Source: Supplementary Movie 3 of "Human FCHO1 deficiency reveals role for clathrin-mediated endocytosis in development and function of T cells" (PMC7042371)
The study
The authors examine FCHO1 variants found in patients with low T-cell counts. FCHO1 is a protein of early clathrin-mediated endocytosis. They express normal or variant FCHO1 in cultured human cells.

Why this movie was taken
It is one of three live-cell movies comparing normal and patient-variant FCHO1. SK-MEL-2 cells, with their own FCHO1 gene deleted by CRISPR/Cas9, stably express a GFP-FCHO1 fusion (green). Clathrin light chain A carries RFP (red) at one copy of its own gene. Confocal imaging, 1 s intervals. The same view is shown in sections: GFP alone first, then RFP alone, then both combined, so a colour change between sections is editing, not biology. No clock; the scale bar length and the dotted box are not explained. The variant is uncertain: the supplementary list says Stop687 (truncated), but the main text describes live imaging of normal, R679P and A34P FCHO1, and its figure order would make this A34P.

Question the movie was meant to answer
How are the FCHO1 fusion protein and clathrin distributed over time, and how do their signals relate in space and time?

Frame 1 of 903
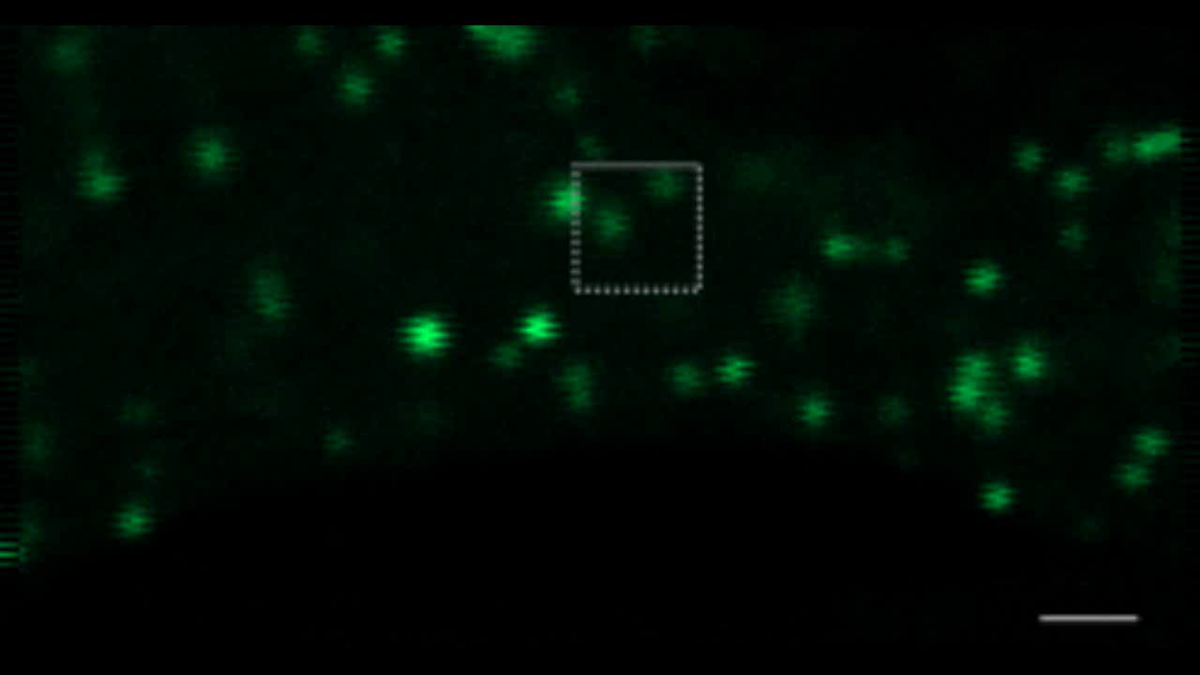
These SK-MEL-2 cells carry a GFP-FCHO1 variant in place of their own FCHO1, and the movie asks whether it still works with clathrin. In other work, FCHO1 acts at the start of endocytosis: its F-BAR domain binds PIP2-rich plasma membrane, its linker helps activate the adaptor AP-2, and its C-terminal μ-homology domain binds Eps15 and intersectin. AP-2 then recruits clathrin, and the lattice grows into a pit that usually pinches off within about a minute or two. FCHO1 normally gathers with the early coat and leaves around scission, so its spots should appear and fade along with clathrin. A truncation (Stop687) would lose most of the μ-homology domain, whereas A34P would alter the F-BAR domain; which one this cell expresses is unsettled.

At this moment the fusion protein is concentrated in discrete spots over a dim, diffuse pool, and the cell ends at a smooth curved margin with no signal beyond it. So this variant can still cluster. The spots differ widely in brightness, and some merge into elongated groups, which could reflect assemblies of different age, several neighbouring sites, or protein aggregates. One frame of GFP alone cannot separate coated pits from clathrin-free clusters; spot lifetimes and the clathrin signal will be needed.

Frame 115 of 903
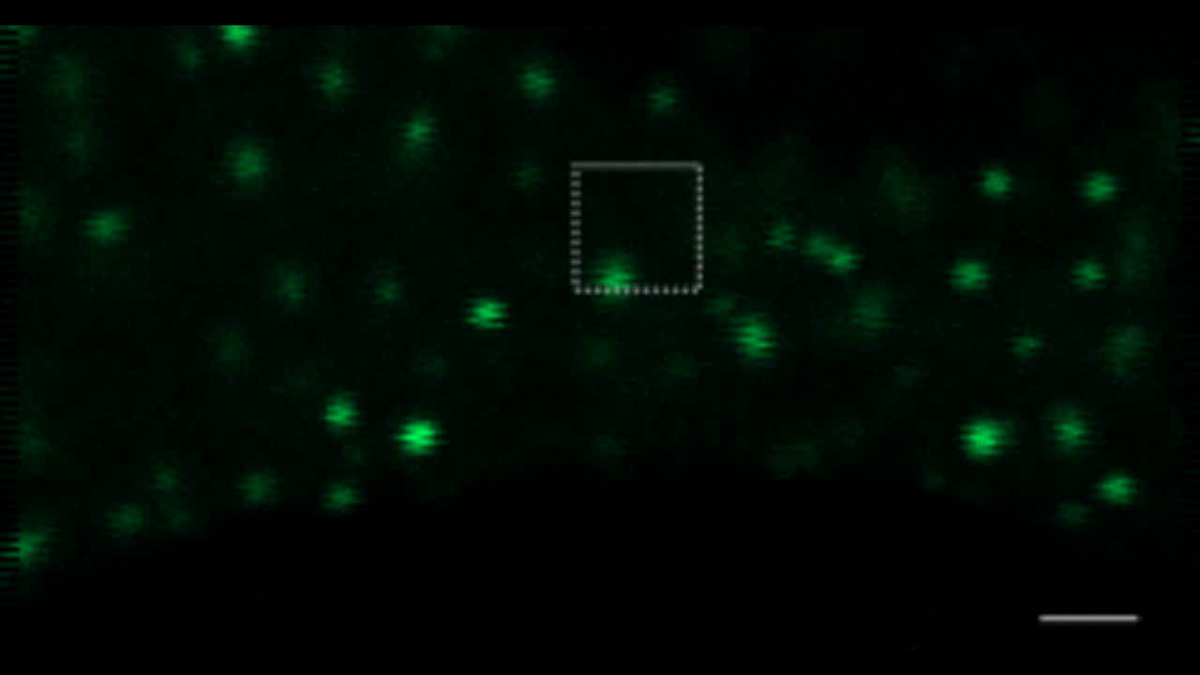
The fusion protein is behaving less like an endocytic coat component and more like mobile bodies inside the cell. Coated pits stay nearly fixed in the membrane, brightening and fading in place, but over roughly two minutes (at 1 s per frame) these spots rearrange across the cell while about 50 remain detectable. The cell margin creeps outward by up to 0.4 of a scale bar. In the boxed area, two spots come into contact, form an elongated pair and then appear as a single round, brighter body for at least 12 s. Its signal is about that of both together, then falls by roughly 40% within 2 s, as another bright body appears just outside the box. The partner therefore probably left, so the two had adhered or overlapped in depth rather than fused; slipping out of focus is also possible. The remaining body then moves a little toward the cell margin.

Adhering droplets, vesicles or protein aggregates could all behave this way. The mobility suggests weak membrane anchoring. A damaged F-BAR domain (A34P) would explain that simply, but a truncated protein might misfold or aggregate, so the variant stays open. Clathrin's presence in these bodies is still untested.

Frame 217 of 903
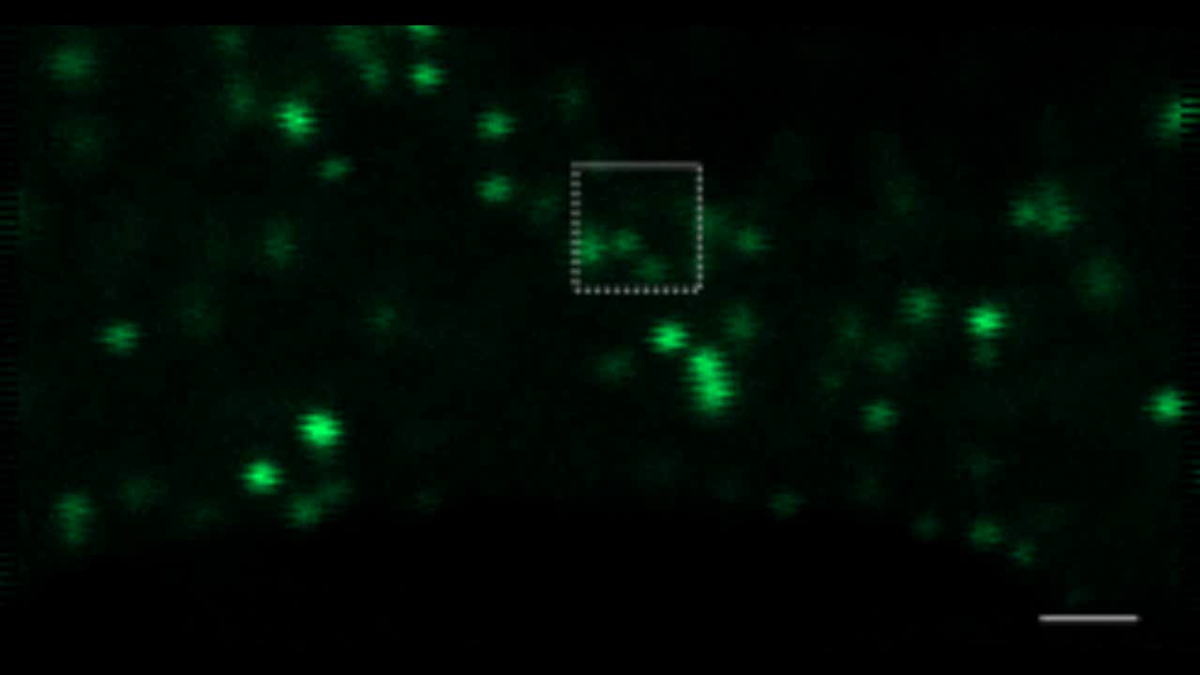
The fusion protein remains in mobile bodies that meet and separate, with little sign of a coated-pit cycle of appearing, maturing and vanishing in place. Over about 100 s (at 1 s per frame) the cell margin creeps outward, by roughly a quarter of a scale bar in the middle and up to 0.6 toward one end, while the bodies rearrange individually, so they move within the cell. A bright one toward the margin persists throughout; it repeatedly touches a smaller body and looks single from about 45 s on.

In the box, a faint body is joined by another, forms an elongated pair, and then two and finally three separate spots are visible. Just below, several bright bodies gather into a chain that stays elongated for tens of seconds. Contact again often does not end in one round body, as fully liquid droplets would be expected to do. Tethered vesicles, slow-fusing gel-like condensates or bodies overlapping in depth would fit better. Displacements grow nearly with the square root of time, so most wandering looks like loose diffusion or cytoplasmic jostling. One bright body, however, twice shifts about 0.8 of a scale bar within 2 s, which suggests an added pull, perhaps a motor. Clathrin's part remains untested.

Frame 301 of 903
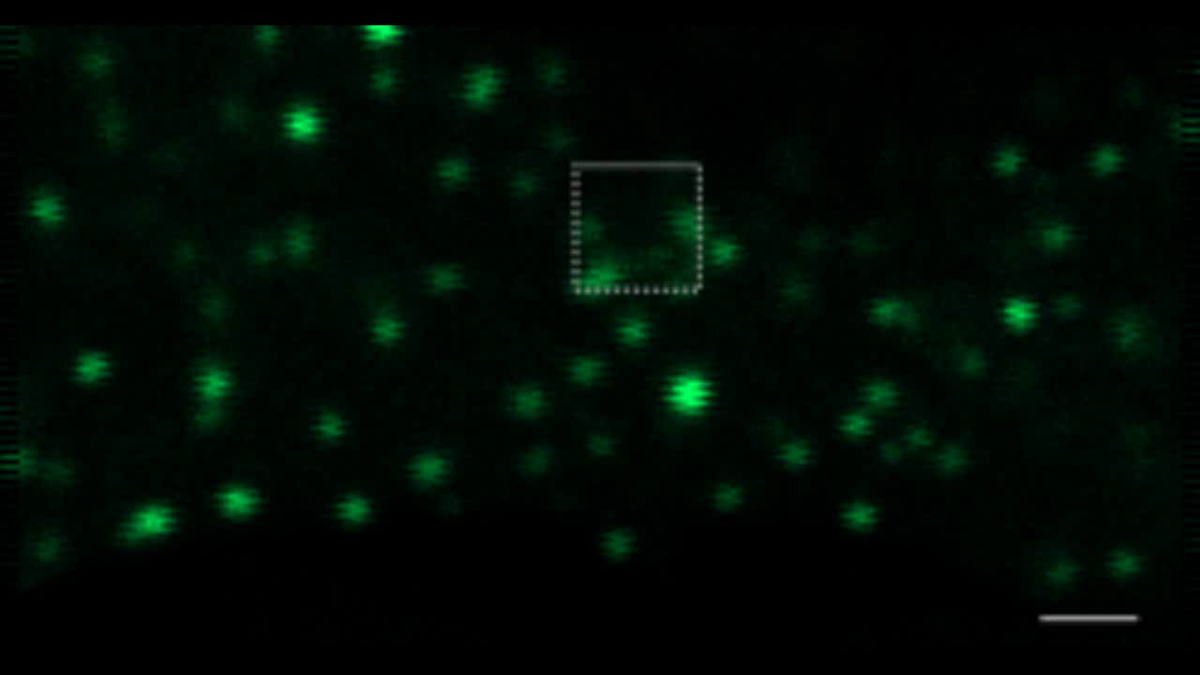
The fusion protein's bodies now show both outcomes of contact: separation and probable fusion. Below the box, the elongated pair from the last note comes apart within about 15 s. Two bodies in this group later approach again, and around 70 s into the interval a single round, brighter body sits between their last positions, with about their summed signal, and stays compact for the remaining 14 s. An earlier body in the box also looked single for that long before losing its partner, so this fusion is not yet secure.

Selective merging would suit viscous condensates, with bodies passing at different depths explaining the separations. Homotypic vesicle fusion or tight adhesion remain possible. One bright body on the far side of the box persists for about 84 s with only a short drift, so motility differs among bodies.

Toward the end more bodies are in focus, about 64 against about 55 before, while the diffuse pool between them dims by roughly a fifth. More of the protein may be entering bodies, although a small focal drift could do the same. Self-association has survived in this variant, whichever mutation it carries. GFP alone still cannot reveal whether clathrin is present.

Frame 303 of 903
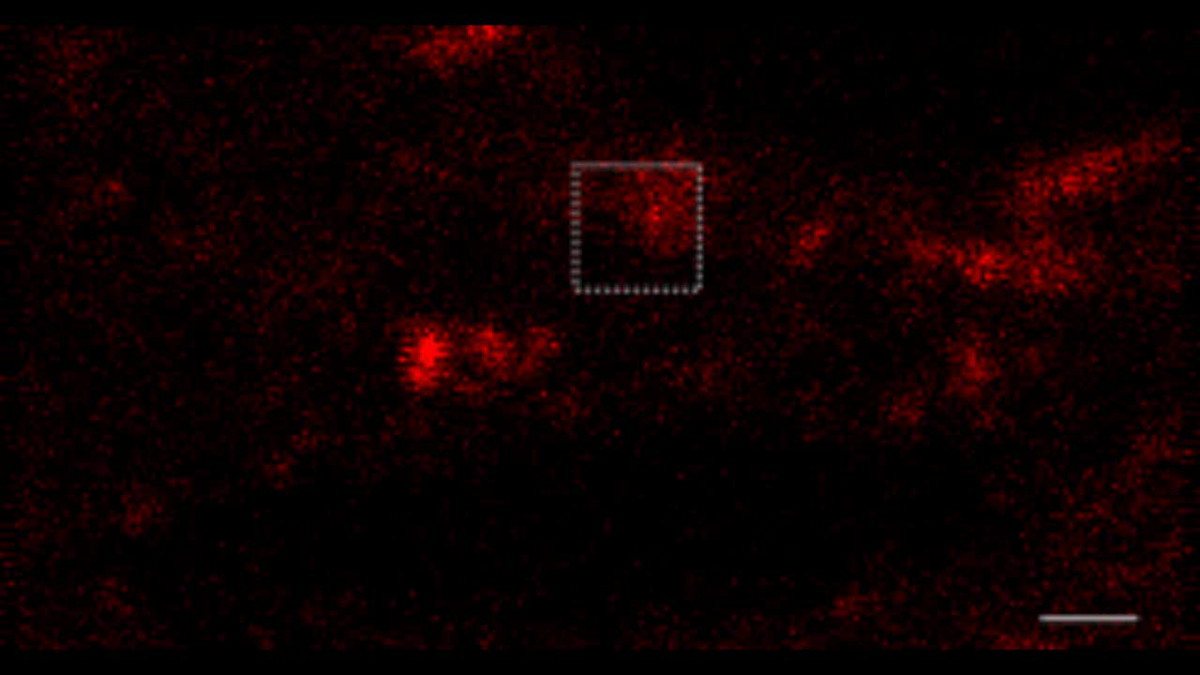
Clathrin, now shown alone, is organised quite differently from the FCHO1 fusion protein. It sits in a few broad, irregular or elongated structures over a grainy haze: one compact bright structure with two weaker neighbours, a diffuse patch in the box, and streaks farther along the cell. If most fusion-protein bodies carried a substantial clathrin coat, dozens of small round clathrin spots would be expected, and they are not evident. This is the first hint that the bodies are largely clathrin-poor.

The larger structures resemble clathrin on trans-Golgi or endosomal membranes, as known from other cells, which would suit an optical plane inside the cell; clustered pits or flat lattices remain possible. Clathrin tagged at one gene copy is dim here, so small coats could be lost in the noise.

By the frame count, this section probably replays the recording from its start, so positions should not be matched to frame 301; the combined section must test overlap.

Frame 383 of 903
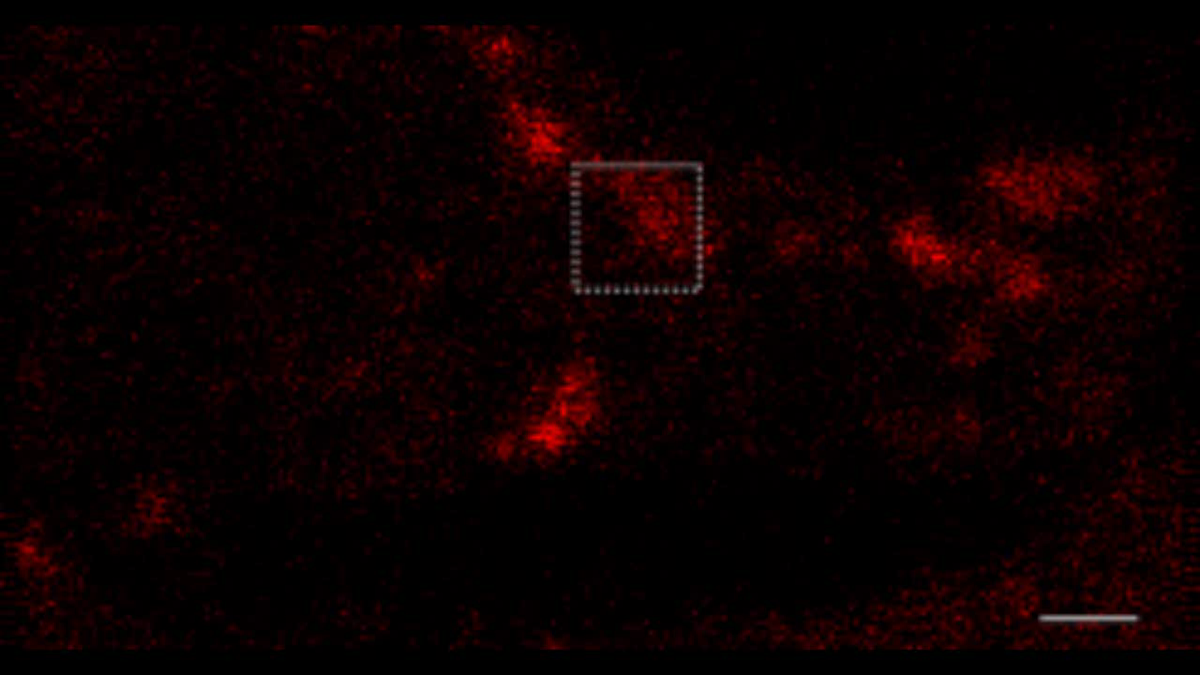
Clathrin behaves here as a coat on a few large, shifting membrane structures, not as a field of pits assembling and vanishing in place. Over about 80 s (at 1 s per frame), the brightest group below the box changes from a row of three into a compact spot with a fainter neighbour, drifts several spot-widths, and ends as an oblique streak. The boxed patch and the streaks farther along the cell persist, changing shape less. A small, bright clathrin spot enters the box at about 28 s, meets the patch, and is no longer distinct from it by about 55 s, so small mobile carriers also exist. Beside the box, a structure becomes distinct only in the last 15–25 s, probably moving into the focal plane, although local recruitment is possible.

Such drift and reshaping suit trans-Golgi or endosomal membranes and make fixed flat lattices less likely. The boxed patch, its neighbour and the streaks line a signal-poor zone that could be the nucleus or the thin cell border. A second, oval clathrin-free region lies beyond the sharp edge of FCHO1. The clathrin haze on its far side has almost no diffuse FCHO1 there, so it may belong to a neighbouring cell rather than to this one. Clathrin still shows no obvious population matching the numerous FCHO1 bodies, but dim coats could be missed, and overlap remains untested.

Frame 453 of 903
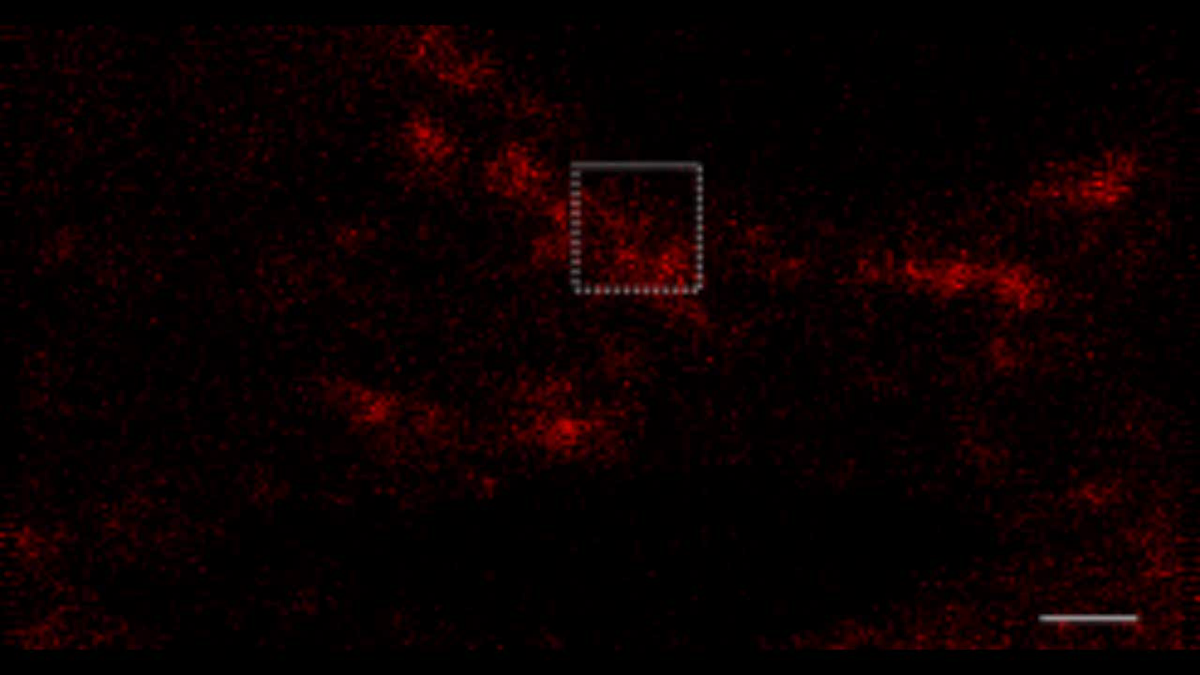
Clathrin stays on the same few large membrane structures, which keep changing shape without a visible pit cycle. In the box, the patch tightens into a brighter core over the first 20–25 s, spreads into haze within about another 12 s, then gathers on the side facing the sharp FCHO1 edge. The neighbouring structure along the signal-poor zone loosens and ends as several patches, roughly in line with the boxed one. Farther along the cell, two adjacent structures join into a streak within about 12 s and stay elongated for the remaining minute, without rounding up.

Reshaping around persistent sites suits trans-Golgi or endosomal tubules, with clathrin probably exchanging on them as membrane shifts through the optical plane. The group near the sharp edge persists too, and a weaker, variable neighbour is present there from about 23 s on. Clathrin and the FCHO1 bodies therefore differ in shape and behaviour, but contact between them still needs the combined section.

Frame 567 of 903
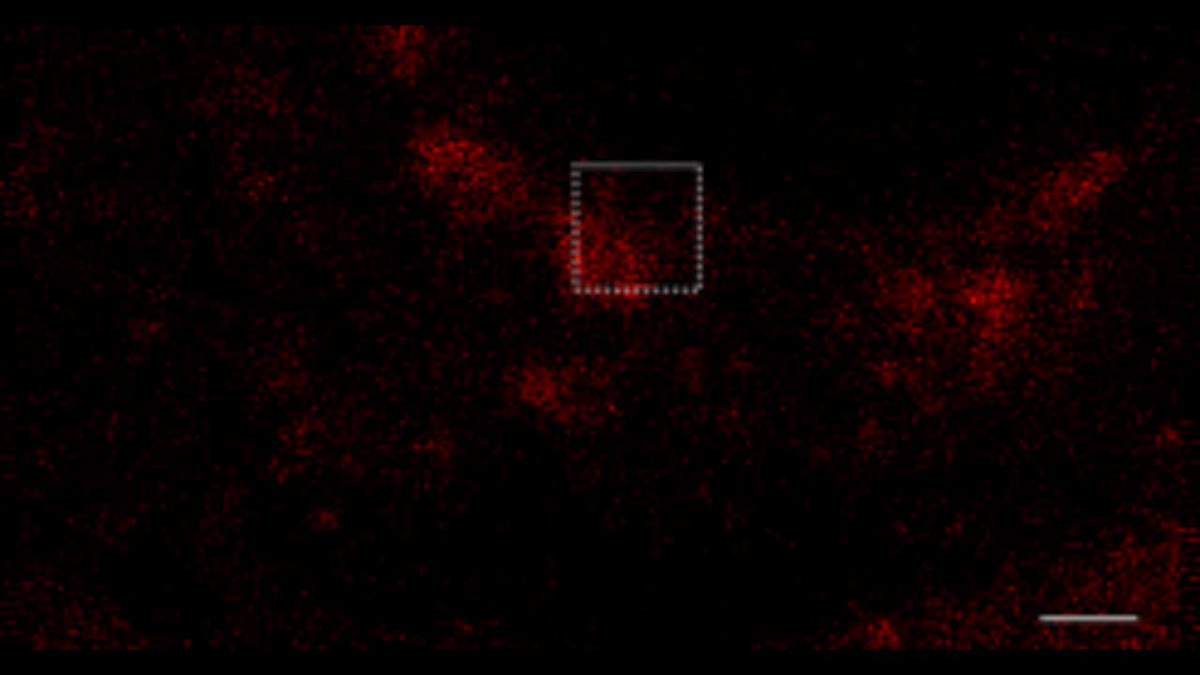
Clathrin remains on a small set of long-lived structures, but the coat within each is rearranged over tens of seconds. In the box, the patch persists for the whole interval (about 114 s at 1 s per frame), while its bulk shifts a short way along the cell. Its neighbour along the signal-poor zone briefly joins it in a band, thins and nearly fades by about 75 s, then returns as a broad patch. That fading and return near one site suits membrane passing through the focal plane, or clathrin lost and re-recruited there, better than a single pit pinching off.

The long streak farther along the cell breaks into two spots by about 75 s, then loosens into irregular patches. It is probably several adjacent domains or a reshaping tubule. Near the sharp FCHO1 edge, the main spot spreads and drifts, and its neighbour is lost by the end. The clathrin signal as a whole is also dimming slowly, probably by bleaching, so gradual fading alone does not show loss of coat.

Trans-Golgi or endosomal membranes still fit best, though several structures line the signal-poor zone, so if that zone lies outside the cell, clustered coats at the border remain possible.

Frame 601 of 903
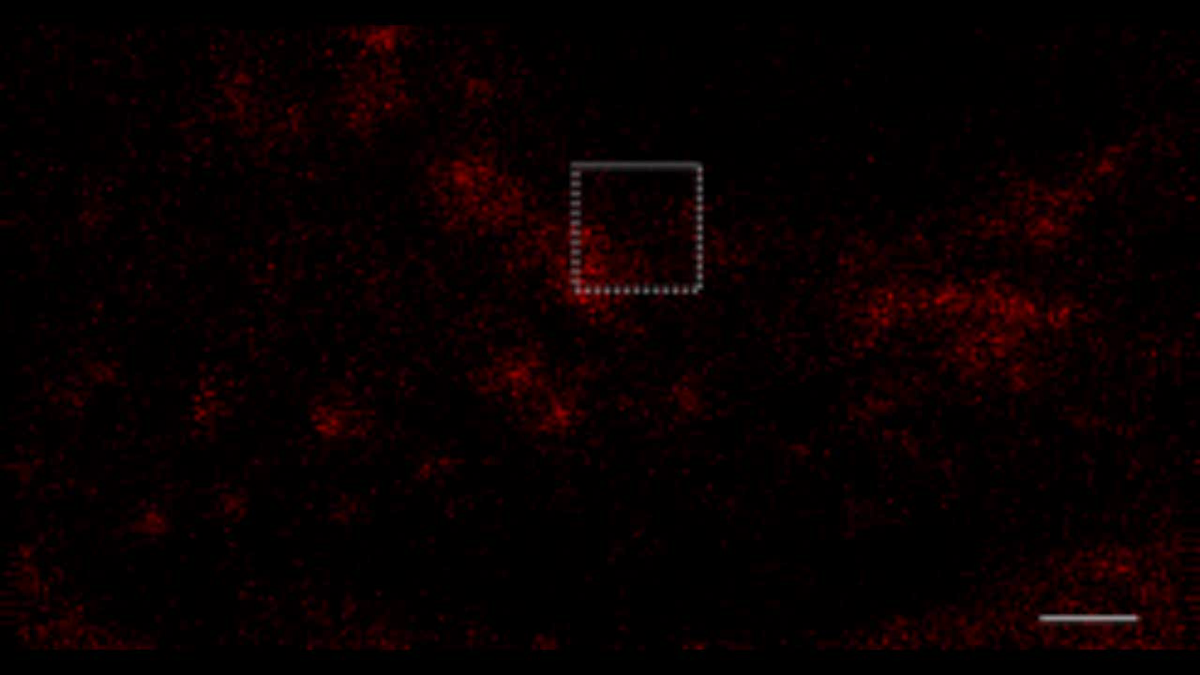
Clathrin keeps remodelling on its large structures, which link and separate within seconds. In the first 6–11 s (at 1 s per frame), a faint strand joins the boxed patch to its neighbour along the signal-poor zone. The neighbour then stretches into a streak, splits in two by about 23 s, and by the end is a compact patch with only haze toward the box. Farther along the cell, adjacent patches repeatedly form a continuous band. This suits tubular trans-Golgi or endosomal membranes moving through the focal plane, though clathrin exchange between close domains could look similar.

Small clathrin spots are also visible in the cytoplasm between the box and the sharp FCHO1 edge, so not only large structures carry clathrin. One stays nearly fixed for at least 17 s, and another drifts slightly over about 11 s. Since this section replays the same recording, they can be compared with the GFP-only section: several lie where FCHO1 bodies sat at its end. These spots may therefore be FCHO1 bodies carrying a little clathrin, although some spill-over of FCHO1 signal could contribute. None shows a complete assembly cycle. Many FCHO1 bodies have no matching spot that is visible here.

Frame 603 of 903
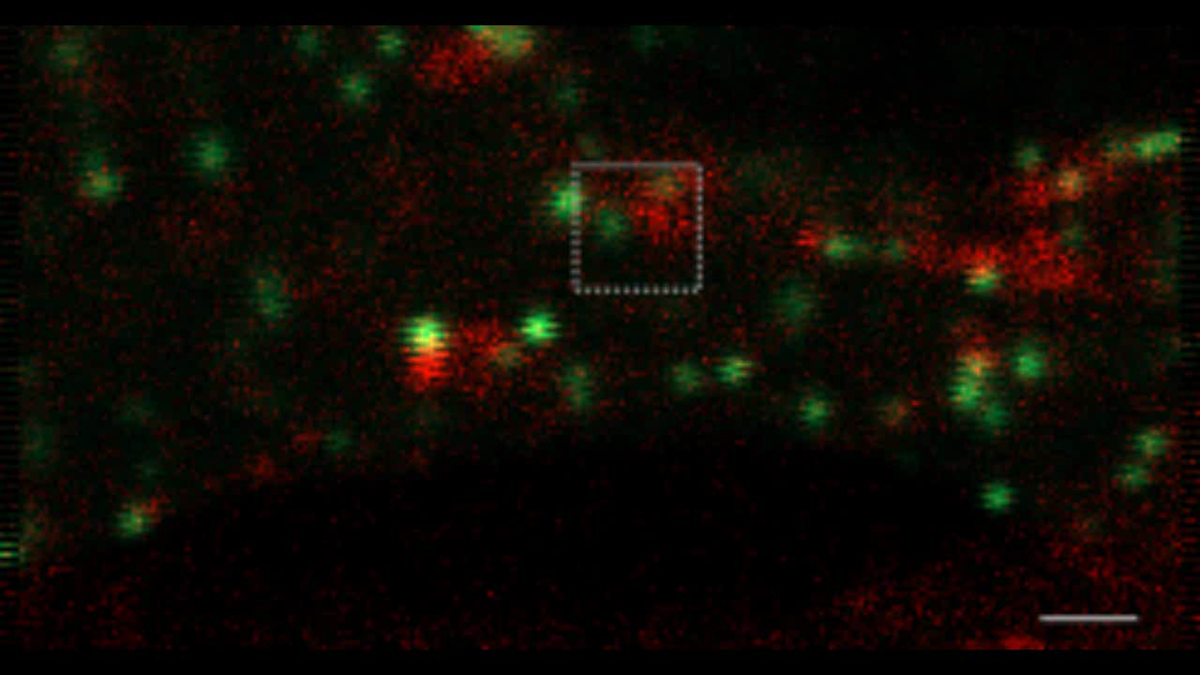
The FCHO1 fusion protein and clathrin now appear together, and their main pools occupy separate structures in the same cytoplasm. The combined section restarts the recording, since clathrin's compact spot and weaker neighbours are back near the sharp FCHO1 edge, so the jump from frame 601 is not biology.

The broad clathrin patch in the box and the streaks farther along the cell are mostly FCHO1-poor. The brightest body abuts the compact clathrin spot with only a narrow mixed zone. Association is nevertheless more than chance: about half of the brighter bodies lie on raised clathrin signal, against about one in seven points half a scale bar away. Many of these signals are weak. The offset between larger partners points in different directions, so channel misalignment alone would not explain it.

Functional coats should carry both proteins at one spot. The weak overlap could mean small clathrin coats on the bodies, condensates docking on trans-Golgi or endosomal membranes, or some FCHO1 signal spilling into the clathrin channel; whether partners move together and differ in clathrin will help decide.

